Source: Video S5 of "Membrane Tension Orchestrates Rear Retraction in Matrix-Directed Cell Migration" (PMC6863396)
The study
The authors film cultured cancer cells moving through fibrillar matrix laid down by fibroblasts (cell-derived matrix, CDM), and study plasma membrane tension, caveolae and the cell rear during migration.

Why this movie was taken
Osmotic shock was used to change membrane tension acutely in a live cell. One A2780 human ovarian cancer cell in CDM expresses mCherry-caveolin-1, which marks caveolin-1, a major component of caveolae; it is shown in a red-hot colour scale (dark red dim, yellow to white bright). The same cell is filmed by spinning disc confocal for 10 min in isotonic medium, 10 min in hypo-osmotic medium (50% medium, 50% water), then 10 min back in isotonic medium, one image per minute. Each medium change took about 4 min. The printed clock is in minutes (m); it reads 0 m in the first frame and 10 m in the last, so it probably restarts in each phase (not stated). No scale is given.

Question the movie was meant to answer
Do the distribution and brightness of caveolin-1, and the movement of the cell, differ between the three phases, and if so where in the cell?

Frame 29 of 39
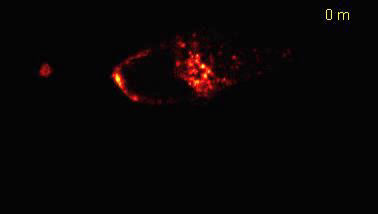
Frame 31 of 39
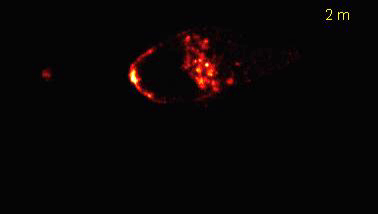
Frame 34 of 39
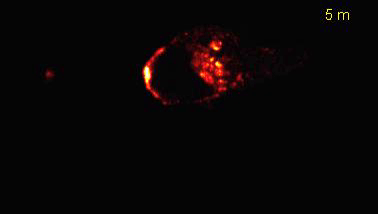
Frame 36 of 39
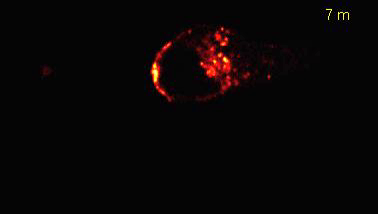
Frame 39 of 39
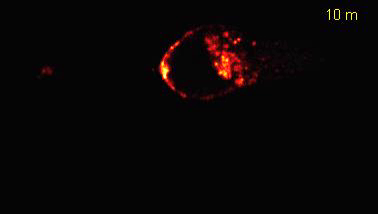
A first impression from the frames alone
Rear retraction overshoots its baseline pace after the shock is reversed. Frames: over the ten-minute return phase the rear advances nearly twice as far as in the baseline, fastest in the first minutes while rear caveolin-1 is still intensifying. Inference: volume loss below the starting volume could leave the membrane slacker than at baseline, or the reversal could trigger a pulse of contractility. A simple return to the starting state would not predict an overshoot.

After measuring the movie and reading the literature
Cell rear catches up fast after swelling reversal
In one filmed cancer cell, after swelling was reversed the back edge moved forward almost twice as fast as before the shock, but the cell body did not, so the back was catching up; whether the reversal caused this is untested.

The cause of this speed-up cannot be tested here. There is no mock medium exchange, no volume, tension or myosin measurement, and no displacement data for the paper's other shock-and-return cells. One cell that received no osmotic change sped up about four-fold within its clip (1 of 4 tracked), so acceleration is not specific to shock reversal.

What is seen, in the one filmed cell, is clear. The rear edge moves about 2.5 pixels per minute before and during the shock and 4.5 to 4.8 after return, by three edge measurements. A shed membrane fragment serves as a landmark; correcting for it leaves 4.5. It also places the rise at the medium change, though that depends on a 9-pixel fragment jump. The cell in Figure 3A, the only still-figure cell shown in all three phases, moves its rear about 1.6 times further after than before, by eye.

The overshoot belongs to the rear and not to the cell. The caveolin-1 cluster beside the nucleus ran at 4.3 pixels per minute at baseline, 1.3 in shock and 2.8 after return. At baseline the body outran a rear attached to a patch later torn off. After return the rear closes on the body, from 88 to 69 pixels, and the cell looks wider. About 40% of the rear's advance is compaction. The cell does not return to its starting shape, so a simple return is not the right comparison. In this cell the shock did not slow the rear, unlike the paper's population.

Osmotic slackening is plausible. Kidney cells put through the same dilution and return end smaller than they began, traction rises as cells shrink, shock lowers rear RhoA activity, and caveolae rebuild in a ROCK-dependent way. None of this shows that it happened here. Equally serious rivals are release of a stuck rear and return to ordinary speed: recovered cells in scaled figures move about 1.1 µm per minute by my estimate, close to the control mean.

The paper reports only that retraction is re-established. Its model regains the old plateau, and its displacement and RhoA plots have no return arm. The nearest known work is the paper itself; what is new is the ratio and the separation of rear from body.

Verdict: a real rear speed-up in one cell, echoed in one still figure, best read as catch-up, with osmotic cause slightly below even odds. Tracking the paper's 12 three-phase cells plus mock exchanges would settle it.

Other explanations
1. Tether release or a normal stick-and-catch-up cycle. For: at baseline the rear lagged (gap 85→107 px) while attached to a patch shed at frames 9-10; the gap was already closing in the shock (112→100); the softened-matrix cell, with no osmotic change, speeds from 1.20 to 4.97 px/min. Against: after the patch separated, the rear stayed at ~2.6 px/min through the shock. Likelihood of a substantial share: 0.45.
2. Regression to ordinary speed. For: control mean about 5.2 µm per 5 min (Fig. S3C); by eye, the Fig. 3A cell runs ~0.66 µm/min before and ~1.1 after, and the Fig. 3C cell ~1.1, so recovered speeds look normal and baseline slow. Against: S5 has no scale and cannot be placed. 0.4.
3. Disturbance by aspirating and pipetting medium. For: no mock exchange seen. Against: the first exchange was not followed by acceleration. 0.1.
4. Focus change. For: the shed fragment dims from ~43,000 to ~17,000 units across the exchange and to ~2,000-5,000 later. Against: a steady 45 px advance of a sharp edge is hard to get from focus. 0.1 as main cause; it could inflate the widening.
5. Display scaling or threshold. Against: edge definitions agree. <0.05.
Unperturbed control cell: 3.56 then 3.58 px/min; third mmc2 cell 3.50 then 3.20; mmc7 before drug 9.3 then 7.8. These three of four do not accelerate.

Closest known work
Nearest: PMC6863396 (source, opened). Same movie; reports that rear retraction recovers, shows a larger after-shock displacement in Fig. 3A without comment. Left as new: the number (1.8-1.9x baseline in one cell, ~1.6x by eye in another) and that in the movie's cell the body is slower than baseline, so the rear is catching up.
PMC2809319 (opened): same 1:1 dilution and return leaves kidney cells below starting volume; no migration.
PMC10579240 (opened): traction rises as cells shrink; no return from hypotonic medium in migrating cells in the passages read.
PMC11509677 (opened): caveolae recover within 30 min, need ROCK; core caveolar proteins do not differ between untreated and recovered; no rear speed over the cycle in the passages read.
PMC7984637 (opened): models of rear retraction; stochastic runs fluctuate 55-85% unprovoked, which favours natural variation.
PMC5552771 (abstract only): hypotonic treatment flattens caveolae.
Seven searches listed no paper whose title or opening reports a rear-speed overshoot.

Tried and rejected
Convex-hull length/area and nuclear-hole area: segmentation broke up, not used. Fixed-row edge in shock: jumps on the dim rear. Front tip: too noisy, beyond suggesting a slower front in shock. Lateral drift as cause: rejected for the return phase by the fragment, untestable at baseline. Natural variation: I expected no acceleration without shock; 3 of 4 tracked cells fit that, but the softened-matrix cell accelerated about four-fold, so my earlier reliance on the control cell alone was too kind to the osmotic reading. mmc4 is a low-magnification phase movie, unusable.

